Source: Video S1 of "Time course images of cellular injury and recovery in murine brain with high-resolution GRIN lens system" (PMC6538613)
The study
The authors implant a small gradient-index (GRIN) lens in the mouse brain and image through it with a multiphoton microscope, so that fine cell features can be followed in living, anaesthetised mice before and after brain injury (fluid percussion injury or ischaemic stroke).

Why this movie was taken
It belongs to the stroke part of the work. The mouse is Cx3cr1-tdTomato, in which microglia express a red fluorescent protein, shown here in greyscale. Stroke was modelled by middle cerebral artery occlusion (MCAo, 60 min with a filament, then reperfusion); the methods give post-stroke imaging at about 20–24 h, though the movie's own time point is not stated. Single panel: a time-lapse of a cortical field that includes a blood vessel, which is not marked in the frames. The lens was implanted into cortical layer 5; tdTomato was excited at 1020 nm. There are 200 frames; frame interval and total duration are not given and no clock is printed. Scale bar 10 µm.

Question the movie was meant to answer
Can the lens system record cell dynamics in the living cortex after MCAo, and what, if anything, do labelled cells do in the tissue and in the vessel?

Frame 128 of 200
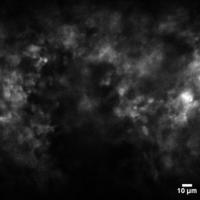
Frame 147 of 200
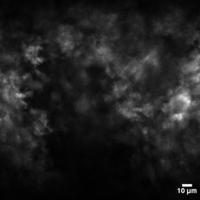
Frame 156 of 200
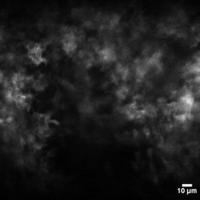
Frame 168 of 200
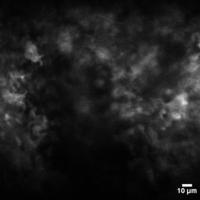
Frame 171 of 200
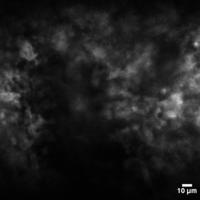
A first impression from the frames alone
A process grows as a hook into the supposed lumen, which challenges either the vessel reading or the growth reading. In the frames, a nub lengthens over about 14 frames into a curved hook. Its tip goes forward about 1 µm per frame while its base stays put, then flattens and fades. A thin process from the neighbouring branch enters the same space at 176-179. Established knowledge: parenchymal microglia do not normally extend into flowing blood. Inference: if this is real growth, that part of the dark area is probably tissue poor in label, a perivascular space or a space left by lost cells. It could also lie above or below a vessel. The passing bodies suggest a vessel and the hook suggests tissue, so the dark area may contain both.

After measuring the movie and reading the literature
Hooked process lengthens at dark area's edge
After a stroke in a living mouse, one labelled brain cell showed a curved arm that lengthened to about 14 micrometres into a dark area edged by lanes of passing bodies, but a single focal plane without a vessel dye cannot show whether the arm truly grew or whether it lay inside, beside or above a vessel.

What cannot be tested comes first. This movie has no z-stack, plasma dye or clock, so true growth, position relative to the lumen and speed remain open. The one focus control that could be run is mixed.

The image event is real, in one cell of one movie. From frame 148 a nub on a labelled cell becomes a hook whose tip advances about 1.06 µm per frame while its base stays lit; the summed signal rises more than tenfold, then the end flares and fades. It survives registration. The fade partly overlaps a lateral jump, so retraction is not shown.

Growth is the leading reading, at about 50%. A bright base with an advancing tip favours it. But when seven regions were compared over the same intervals, left lattice and right tissue were steadier than usual, while lower left, lower right, compact cell and right bright region each changed more than usual in at least one growth window. The field's texture never returns and the shaft dims base-first after 161. A slanted process moving through focus therefore keeps about 35%.

Is the dark area a lumen? Brief moving bodies gather in two lanes at its sides: 22 and 21 of 53 detections, with 2 in the centre and none in the bottom dark zone, where injected bodies are found at least as well. Comparison with bright tissue is weaker, because weak bodies are often missed there. Bodies travel downward, about 10 µm per frame in the clearest left-hand example. This fits traffic along the walls of a vessel, or two narrow limbs. Only 1 of 53 detections falls in the hook's rows, so the hook meets the left lane by extrapolation. The first reader's suggestion that the dark area contains both vessel and non-vessel space is reasonable; tissue poor in label, perivascular space and lost cells were not distinguished.

The supporting event at 176-179 needs correcting: a thin neck comes close to or touches a body that looks separate from about 184 and moves inward.

The source paper mentions only moving microglia and flowing leukocytes; its text, supplement, Fig 6 and Fig 7 show no hook or vessel outline. Vessel-side microglial reaching after MCAo is known in fixed tissue (PMC6513908), and live reaching towards neutrophils after photothrombosis (PMC5854356). What remains new is one suggestive live example. Fast z-stacks with plasma dextran would decide it.

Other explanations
1) Already existing slanted process sliding through a drifting focus (about 35%). For: mixed regional focus test, endless texture turnover, proximal-first dimming, flare and fade. Against: base and shaft stay bright while visible length grows to frame 157-158. 2) Labelled infiltrating or perivascular cell, or a fragment, beginning to leave the edge (about 10%). For: a separate body moves inward from nearly the same place at 178-200. Against: the first hook stays attached and fades. 3) True entry into flowing lumen (about 5%). For: hook lies in line with the left lane. Against: only 1 of 53 detections falls in its rows, and the hook is not visibly swept with the downward traffic; no dextran. 4) Noise, splice, compression or lateral drift (<1%): visible in about 15 successive frames and survives registration.

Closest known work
Nearest, opened in passages: PMC6513908. After MCAo, microglia send prolongations to neutrophils near vessels, and ramifications apparently cross the basal lamina; authors ask for further study. Same: stroke, cell type, vessel-side reaching. Differs: fixed-tissue confocal with a basal lamina label; here live but without vessel label. What is left as new: one live, unlabelled-vessel example of a hook lengthening at such an edge. PMC5854356 (opened): live, photothrombosis, microglia extend processes towards passing neutrophils and engulf them. PMC7753044 (opened): LPS, process elongation towards neutrophil contact. PMC10217139 (opened): LPS, processes enwrap vessels. PMC6513965 (opened): damage-directed process speeds about 1.6-2.6 µm/min, not comparable without a clock. PMC9391347 (opened) and review PMC10976855 (opened): passages read report no luminal entry. PMC8818753 (search opening only): leukocyte-endothelium interaction after 60 min MCAo.

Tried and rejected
Z-stack posing as time-lapse: rejected. Lateral drift making the hook: rejected. Regional focus control: run, mixed. '47 of 53 bodies confined to the dark box' as a comparison with tissue: weakened, because recall in tissue is only about one third for weak bodies. Hook blocks the lane: not testable, traffic is sparse and detections rarely reach those rows. Flare at 161 due to a lane body: a single coincidence (signal 1117 to 1530), not claimed. Count of other advancing tips along the left edge: inconclusive; the tip-front finder kept one maximum per row band, often at its search limit, and did not return this hook, so it fails its own positive control. Automatic tracking of second body before 178: failed.

